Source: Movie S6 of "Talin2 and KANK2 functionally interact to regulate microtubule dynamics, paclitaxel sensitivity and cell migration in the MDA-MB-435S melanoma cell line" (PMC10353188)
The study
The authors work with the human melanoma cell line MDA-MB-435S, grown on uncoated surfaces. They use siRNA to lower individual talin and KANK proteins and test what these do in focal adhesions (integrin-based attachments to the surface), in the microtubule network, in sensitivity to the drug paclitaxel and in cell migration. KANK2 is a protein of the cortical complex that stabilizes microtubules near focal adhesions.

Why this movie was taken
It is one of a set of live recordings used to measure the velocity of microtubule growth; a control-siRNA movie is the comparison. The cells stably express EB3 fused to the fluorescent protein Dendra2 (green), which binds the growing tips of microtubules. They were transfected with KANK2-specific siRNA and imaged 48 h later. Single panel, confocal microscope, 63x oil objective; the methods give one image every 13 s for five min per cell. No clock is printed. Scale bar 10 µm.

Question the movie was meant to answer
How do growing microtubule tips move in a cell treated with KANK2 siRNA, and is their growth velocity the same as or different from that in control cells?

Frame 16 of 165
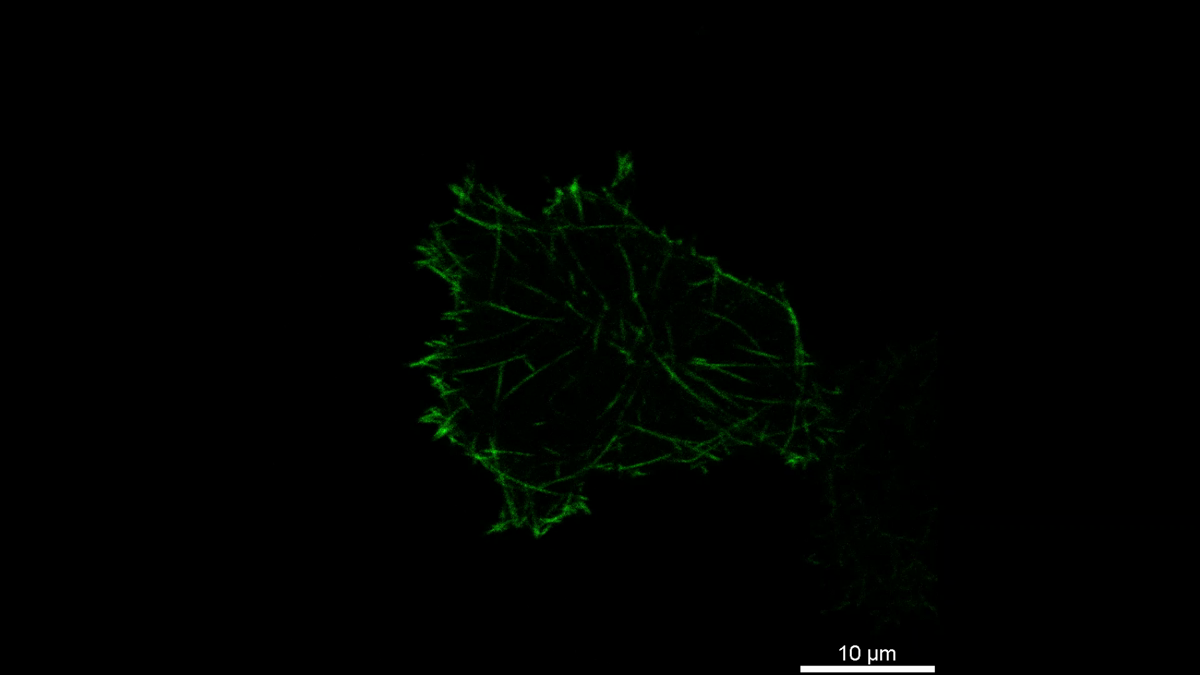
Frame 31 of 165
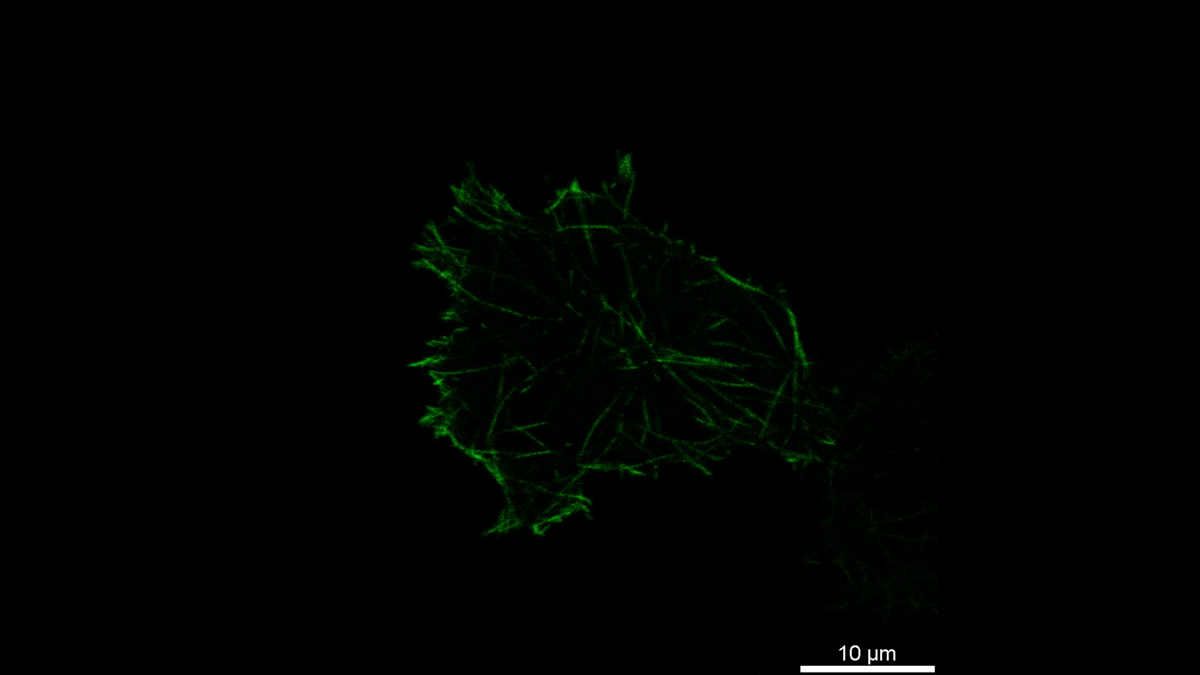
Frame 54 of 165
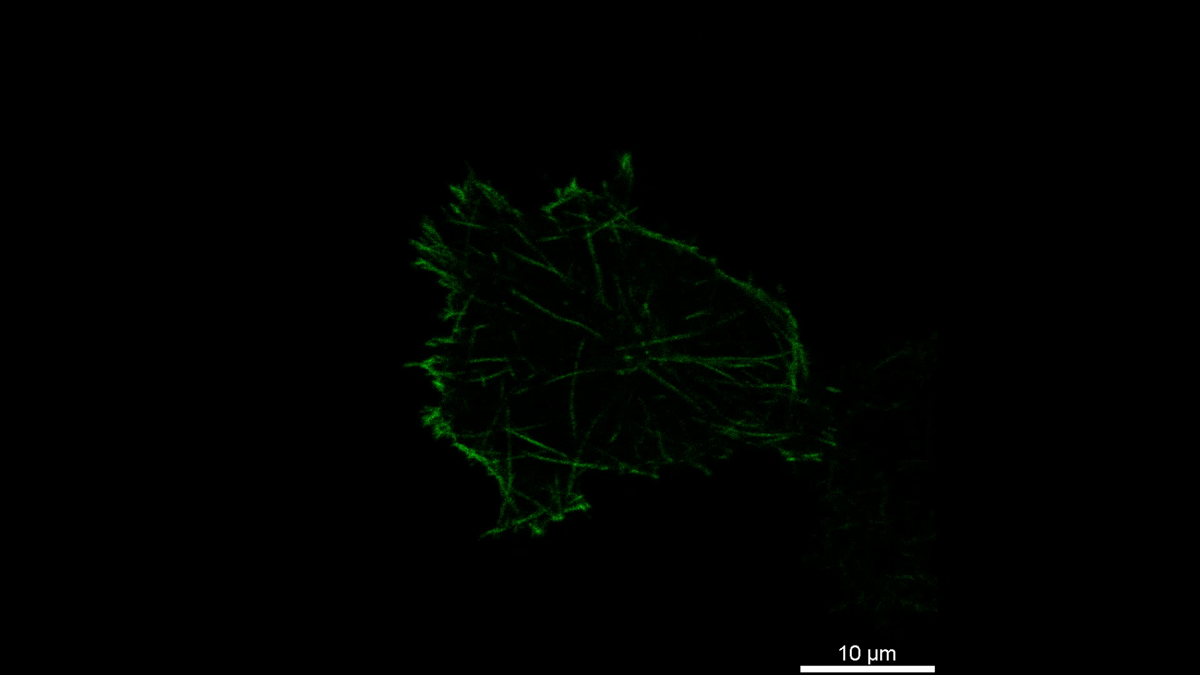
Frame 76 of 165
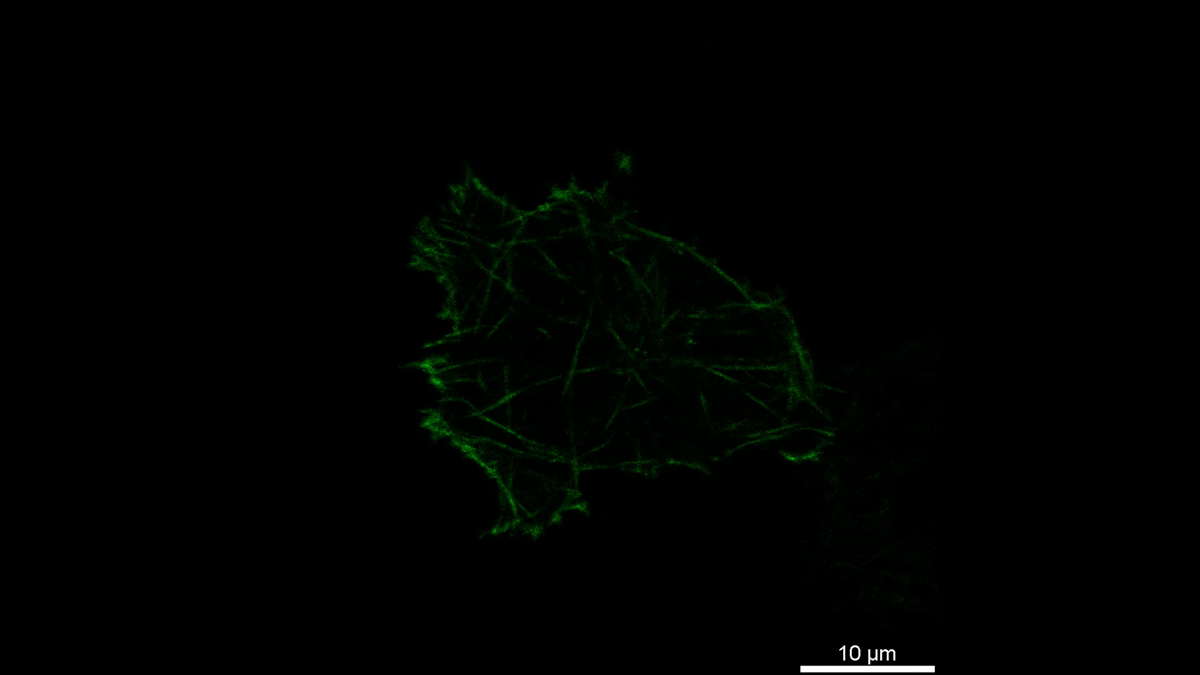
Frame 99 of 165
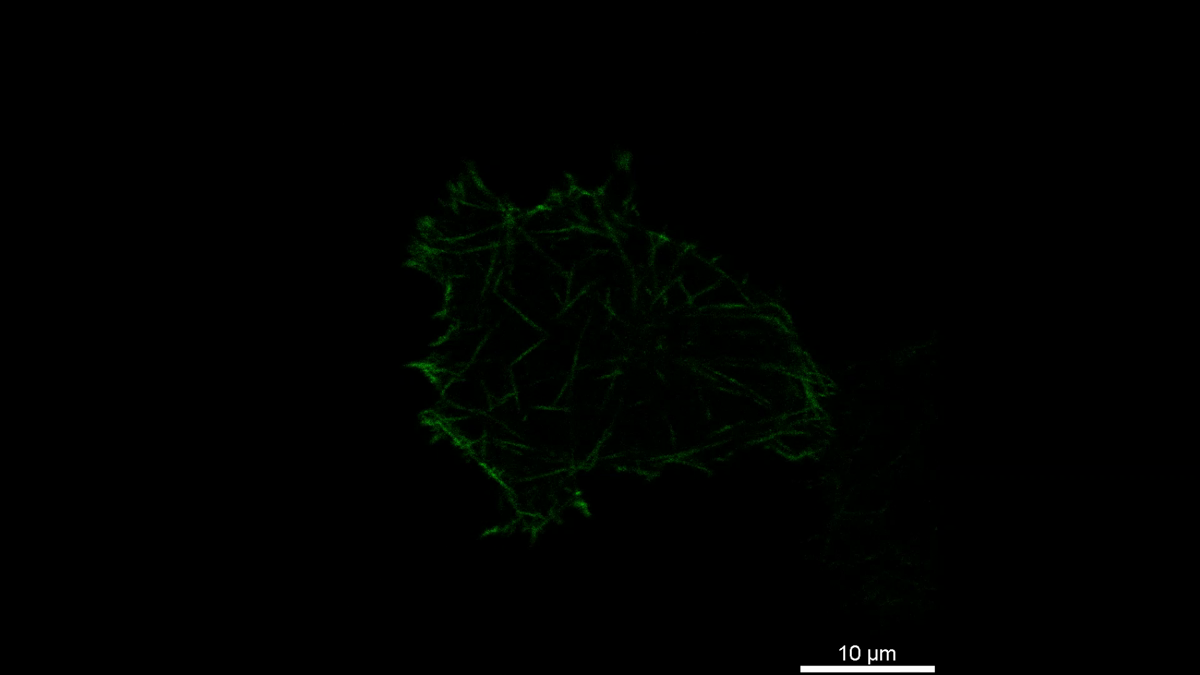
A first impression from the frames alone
EB3 stays for tens of seconds on newly grown lattice, so tips leave micrometre-long tracks instead of short comets. Seen: segments lengthen from fixed rears, remain marked over two or more images, then fade from the old end or in place. The earlier notes measured about 65% of signal kept after 26 s, against about 33% in one control cell. Known: EB decoration normally decays within seconds as lattice matures after GTP hydrolysis. Inference: lattice maturation may be slower, the lattice may be altered, or EB3-Dendra2 may be abundant enough to coat older polymer. The background expects an effect on growth speed, not on lattice lifetime. The control also shows long retention, so part of it probably comes from the reporter.

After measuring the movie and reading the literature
Microtubule tip marker leaves long-lasting tracks, controls included
In all six movies of these melanoma cells a fluorescent marker that normally labels only growing microtubule ends stays on newly built microtubule for one or more images; the one KANK2-depleted cell keeps more than its siRNA control but not more than an untreated cell, and the cause is untested.

The deciding experiment, many matched cells imaged at 1 s with endogenous EB and a KANK2 rescue, cannot be run here. There is one siKANK2 field, its knockdown is not verified in the imaged cell, and no cause is tested.

EB proteins mark the young end of a growing microtubule and normally leave as the lattice matures; about 2 s was reported for EB3 in another cell line. In this movie of 22 real images, stretches that newly light up keep 0.55-0.57 of their signal after two images, 26 s at the stated interval, against 0.38-0.39 in the control-siRNA movie. The difference survives other thresholds, both halves of the movie, another bleaching correction and dimming of the control. The observation is confirmed, with less contrast than first stated. After a single image, however, one control cell keeps more (1.00 against 0.83).

A KANK2-specific cause is not supported. Long retention occurs in 6 of 6 movies. Untreated 435S retains as much or more (0.62-0.73), though from few segments. Two conditions with reduced KANK2, talin1 knockdown and the 3aV clone, keep 0.26 and 0.41; talin2 knockdown, said to mimic KANK2 loss, keeps 0.20. So none of three related conditions is clearly above the control. On the other side, the siKANK2 cell exceeds all three control-siRNA cells, and its dim neighbour also retains strongly, 0.63-0.80 near the noise. Cells in a field resemble each other, which either a recording effect or an siRNA effect would give.

Across movies, slower tips seemed to go with longer retention (rho -0.89, n=6), as a cooler stage or different interval would produce. I do not rely on this: with the other two advance measures of the same call the relation falls to about -0.5 and -0.3, and the front measure may depend on retention. Within movies there is no relation. Tip advance, about 1 um per 13 s, is slow for mammalian cells at 37 C (established knowledge); imaging temperature was not found in the passages read.

Reporter abundance may contribute to long tails, most clearly in 435S, but a neighbour about five times dimmer retains no less.

Fig. 5 and Additional file 8 text treat these movies as velocity data only; the Fig. S8 picture could not be opened. Longer EB zones are known after VEGF and slowed hydrolysis. What remains new is only this persistence in these movies; a KANK2 effect is about 10% likely.

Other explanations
1) KANK2 loss prolongs EB3 binding. For: above 3 of 3 siCtrl cells; 2 of 2 cells in the siKANK2 field. Against: one field; untreated 435S as high; 0 of 3 related conditions clearly raised. About 12%.
2) Reporter abundance alone sets the rank of this cell. For: bright 435S movie with persistent plateau (0.58 at five images) and lit network. Against: neighbour about five times dimmer retains no less; low diffuse background (3.0 vs 5.4), though gain and black level are unknown. About 12%.
3) Display, bleaching or codec. Against: threshold, dimming and bleaching tests; equally dim siTalin1 is short. Codec re-encoding not simulated. About 6%.
4) Slow or paused tips holding signal. Against: no within-movie relation of advance and retention (|rho| <=0.19, all p>0.4).

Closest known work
Nearest opened: PMC3672205 (passages): VEGF lengthens endothelial EB1 comets 2.17 to 3.03 um with full lattice staining in nearly 20% of cells; fixed cells, other stimulus. PMC7018511 (passages): slowed GTP hydrolysis lengthens EB3 binding-region lifetime four-fold in vitro. PMC8606533 (passages): EB3 decoration time about 2 s in cells. PMC4995097 (passages): KANK1/2-depleted HeLa, EB3-mRFP at 0.5 s; growth rates, no lattice retention in passages read. PMC13081611 (passages): same group, RPMI-7951 EB3-Dendra2 with KANK2 siRNA; velocity only. PMC7063070 (passages): KANK2 and microtubule poisons; no EB measurement found. PMC13322201: abstract only. Grimaldi 2014 (CLASPs and EB localisation): not available, lead only. Left as new: only the long EB3-Dendra2 persistence in these movies; no established KANK2 effect.

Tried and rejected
Dimness (dimmed controls 0.36, 0.19, 0.41, unchanged). Bleach correction. Early/late drift. Edge bias: outer 0.55, central 0.60 in siKANK2. Slow growth as direct cause. Shared clock/temperature factor: withdrawn as a finding because the correlation depends on the advance measure. Faster growth in siKANK2 not seen in this one cell, which cannot test the paper's pooled result. One script failed on an empty region and was rerun.

